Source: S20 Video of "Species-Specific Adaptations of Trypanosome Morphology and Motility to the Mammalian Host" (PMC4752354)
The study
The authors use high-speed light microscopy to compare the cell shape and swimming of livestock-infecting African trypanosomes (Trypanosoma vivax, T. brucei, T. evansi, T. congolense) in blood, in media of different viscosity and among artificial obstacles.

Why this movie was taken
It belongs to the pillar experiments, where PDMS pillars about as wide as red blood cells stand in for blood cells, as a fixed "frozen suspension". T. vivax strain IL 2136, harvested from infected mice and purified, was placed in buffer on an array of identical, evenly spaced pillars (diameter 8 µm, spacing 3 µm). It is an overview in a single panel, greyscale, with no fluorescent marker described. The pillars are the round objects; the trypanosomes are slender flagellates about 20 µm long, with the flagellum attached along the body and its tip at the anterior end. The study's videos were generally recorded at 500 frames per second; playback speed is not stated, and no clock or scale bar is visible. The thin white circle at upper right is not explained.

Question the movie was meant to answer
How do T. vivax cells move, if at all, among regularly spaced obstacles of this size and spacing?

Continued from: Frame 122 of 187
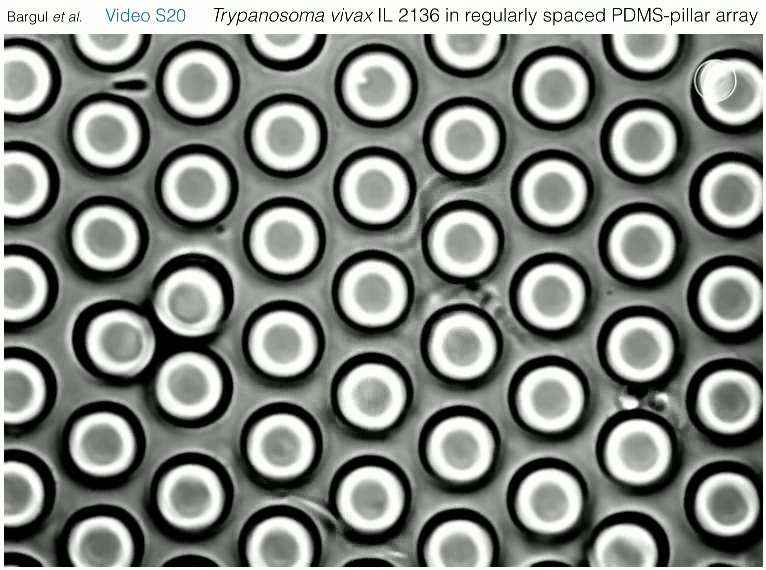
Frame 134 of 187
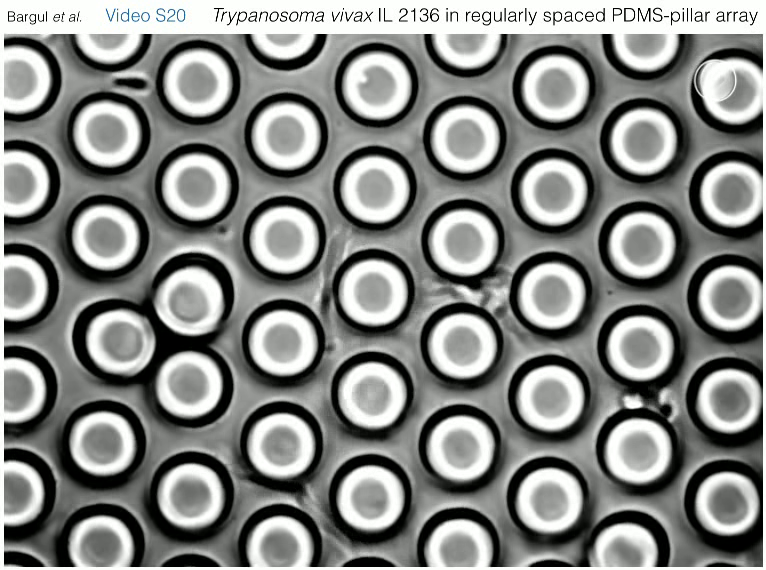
The second *T. vivax* cell turns bending into travel, sliding around one pillar and into the next passage. It unhooks from the first pillar, stretches obliquely across the gap, drapes over the next pillar as an arc, then straightens along that pillar's side. Its rear advances about 16 µm (judged by pillar spacing) and its front at least 10 µm. A small dark feature further down the passage is probably its tip, still leading. Flagellar waves probably drive the flexible body while successive pillars turn it. This close wrapping fits pushing off, but guidance alone could produce it.

The lower parasite's upper end also gains roughly 5 µm, bending beneath the next pillar, and its rear follows. It is now sliding as well as flexing, with its thin end leading.

At the central gap, the body beside the beads comes fully into focus and repeatedly changes from lobes to a wavy streak. A live cell is therefore beating there, distinct from the beads, which keep their shape throughout. The first swimmer's knot reshapes without leaving its gap, remaining delayed.

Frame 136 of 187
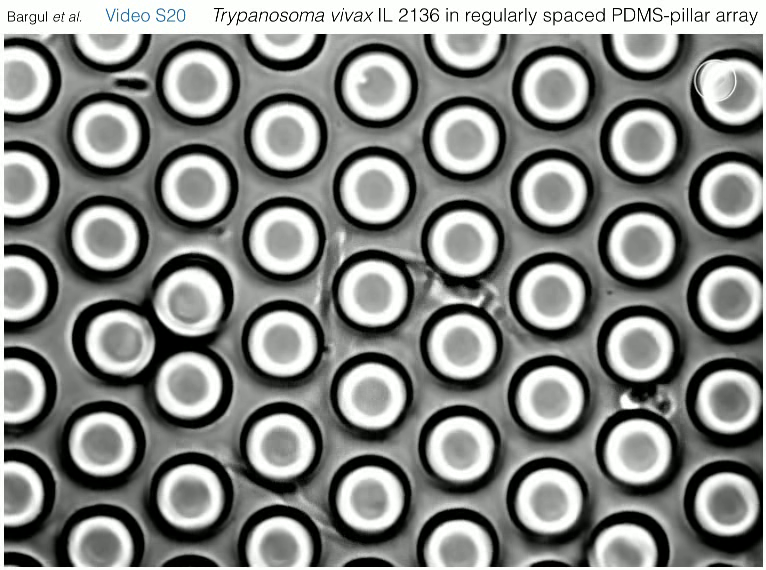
The trypanosome at the central gap starts to reach out of it. Over two frame steps, a dark, jointed stretch of body emerges from the bright lobes, then thins into a slender arc whose end curves against the top of the neighbouring pillar, roughly 4 µm beyond its earlier visible limit. The beads stay as they were, which fits debris beside a live cell. A flagellar wave probably swings or straightens this end into focus; the cell may also be beginning to leave, but its other end has not yet followed clearly.

The lower parasite continues to slide. Its thin front gains about 3 µm, and nearly its full length, about 20 µm, now lies along the passage beneath the pillar as its rear comes into focus.

The second swimmer pauses, straight along its pillar, after long steady travel, so even a fast cell can stall. The first swimmer's knot shifts its lobes within its gap. Both show that beating against pillars need not yield progress.

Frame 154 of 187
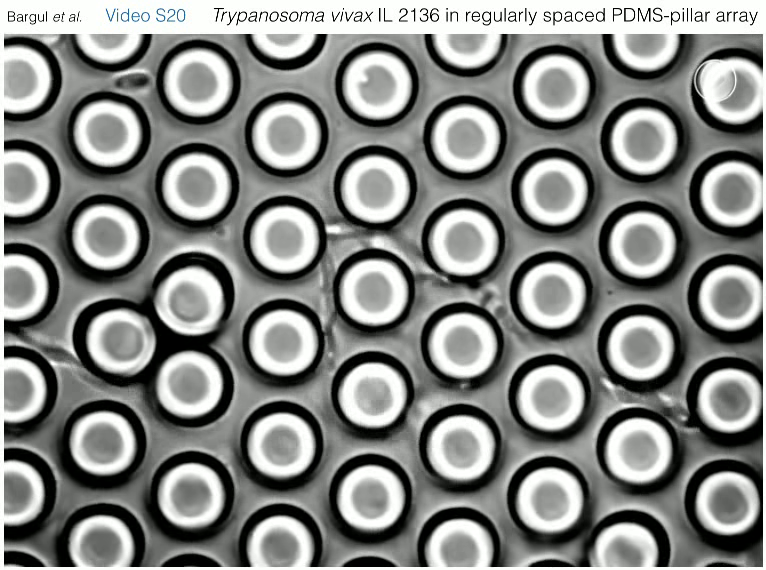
The lower *T. vivax* cell now swims freely, so its long spell of flexing was a delay, not entrapment. It clears its pillar, runs obliquely along one lattice passage just below the leaning pillars and reaches the edge of the view, about 27 µm in all, more than a body length. Its thin end leads, so flagellar waves are probably pulling it tip first along an open passage, with pillars guiding it.

The central cell frees itself too. Its dark, bulky end arcs over the neighbouring pillar and advances roughly 10 µm to a junction, emptying the bright lobes from the gap while the beads stay, as expected of debris. The end that trails is the thin, tapered one, so this cell is probably backing out with its flagellum behind; in narrowly spaced pillars about half of persistent *T. brucei* swimmers move backward this way (PMC3499580). The thin end then stretches back toward the gap. Its heading opposes the first swimmer's, so the lattice imposes no single direction.

The first swimmer's knot loosens and tightens, then opens into a wavy body angled toward the next pillar. The second remains along its pillar, and the upper-left body stays put. Push-off is plausible but unresolved.

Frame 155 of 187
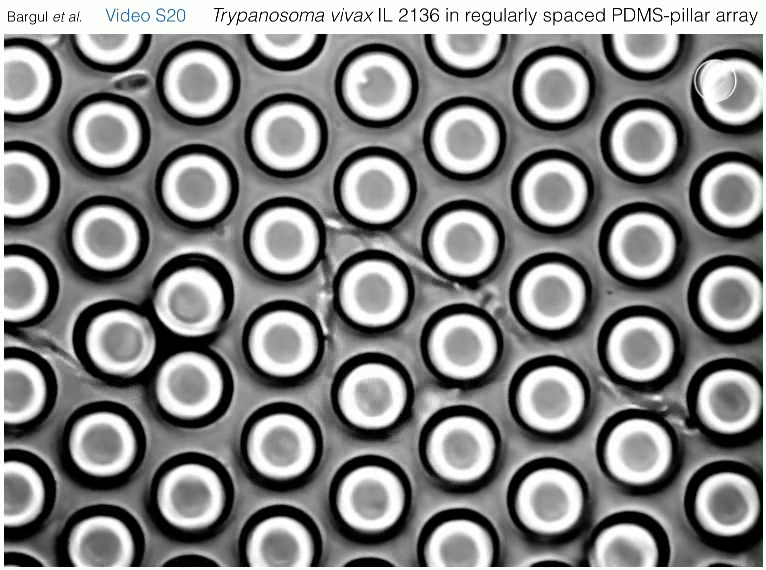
The former central-gap *T. vivax* cell straightens its body over this single frame step but hardly travels. Its rear half was a faint, kinked line and now lies as a smooth, nearly straight streak between two pillars. About 15 µm of the cell can be followed from that end to its bright front, which shifts by less than 1 µm. A passing flagellar wave, with some roll, would probably flatten the bend and bring the rear into focus. The beads stay behind this end, again fitting debris.

The second swimmer is not merely resting along its pillar: its slender streak becomes brighter and more beaded midway, while its lower part darkens and appears to bend against the pillar, with no clear gain. Its pause is therefore probably active beating without progress. The two cells now converge on the same junction, but contact between them is not shown.

The first swimmer flexes in place, the lower cell straightens slightly at the edge of view, and the upper-left body is unchanged.

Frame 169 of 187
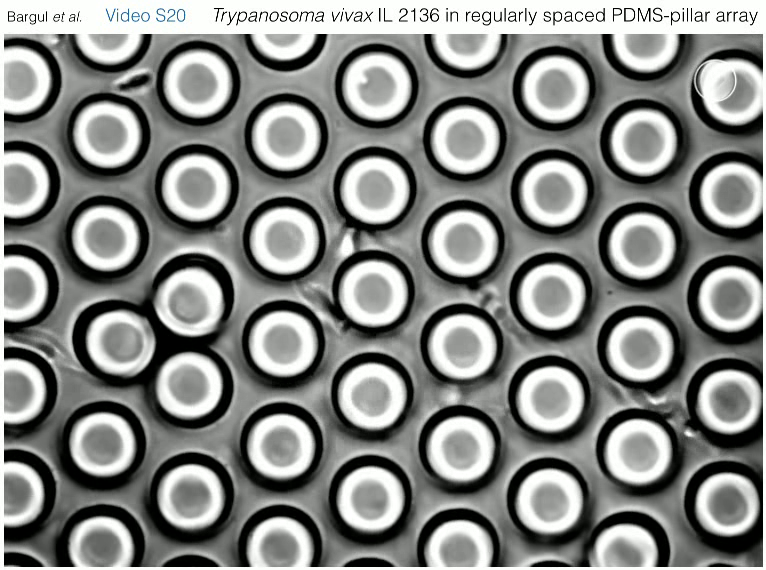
The former central-gap *T. vivax* cell draws itself together at the junction. Its long, slender half shortens over several frames and pulls in by roughly 10 µm, while its bulky end stays beneath the same pillar. The 15 µm body becomes a compact bright spot, then a wedge between two pillars. With no gain at the bulky end, it has probably tilted end-on or bunched up against the pillar; travel out of the focal plane is possible. The closing frames hold a single still image, so the lack of change there says nothing about the cells.

The second swimmer turns: it bends into bright lobes, then lies obliquely, one end against the neighbouring pillar's side and a faint end in a side passage. Flagellar bending probably redirected it, so pillar junctions may be where these cells change course. Contact with the other cell is not seen.

The first swimmer opens out and pushes a thin process about 5 µm into the passage beyond its gap, its rear staying behind, so its flagellar end is probably exploring the way on. A hazy body lower down shifts about 3 µm into a gap, perhaps another trypanosome out of focus. The lower cell flexes at the edge of view; the beads stay put. Push-off remains unresolved.

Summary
T. vivax* swims by passing flagellar bending waves along a flexible, flagellum-bound body; the beat mechanism is known from other work and individual waves are not resolved here. In this lattice, the parasites threaded 3 µm gaps and alternated between sliding and bending in place. No clock is shown, so times are frame numbers; motion ends at frame 165, after which one still image is held. The first cell can be followed without a break: it slid from the upper-left gap to the central beads (frames 1–51), gained little there (51–75), passed over the beads (by 84) and reached the lower-right gap, where it bunched from about 117. Its rear covered about 55 µm between frames 24 and 119. A second cell entered from the upper right, moved steadily for about 50 µm (96–132), more than twice as fast, then stalled along a pillar and turned (155–165). The lower cell flexed for over 100 frames, then travelled about 27 µm (136–154). Another cell, at first out of focus, settled beside the beads by 105, came into focus by 126, left about 10 µm in the opposite direction (136–142) and bunched at a junction. The beads themselves never moved and are probably debris or a dead cell.

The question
The movie clearly shows that *T. vivax* can move among these obstacles: cells slide through successive gaps, bend around pillars and change passage at junctions. Movement is intermittent, and delayed cells often resumed travel. Most swim tip first: a thin end led the first cell (12–105), the second (94–134) and the lower one (130–154). How thrust arises is only partly answered. Pillars guide the body, but wave direction and push-off are not resolved here. In the slowed companion movie (S22), a bend stayed within about 1–2 µm of one place beside a pillar while the cell slid 5–6 µm past it, as expected if bends run from tip toward rear against the pillars. Other work found that *T. brucei* swims faster and more persistently among pillars 8 µm wide and 4 µm apart (PMC3499580). With no pillar-free control or time scale, this movie cannot show whether pillars speed or slow *T. vivax*.

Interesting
1. Cells stall at gaps and later leave, and two cells in one array differed more than twofold in pace. Escape may need a particular body posture or wave phase, as the lower cell's release suggests. The delays are clear; the cause is a guess. Tracking many cells at full frame rate across several spacings would compare dwell times with posture.

2. The central-gap cell left with its thin end trailing, so it may have swum backward. In narrowly spaced pillars about half of persistent *T. brucei* swimmers do so by reversing their beat (PMC3499580). Confidence is moderate for the posture and low for a beat reversal. Marking the flagellar tip, with fast focal stacks, would settle orientation and wave direction.

3. Bodies repeatedly match pillar curvature (frames 122–136). Flexibility may let the flagellum slide along obstacles and perhaps push on them. The close wrapping is fairly certain; force transfer is not. Deflectable pillars calibrated for force, compared with pillars of other diameters, could test it.

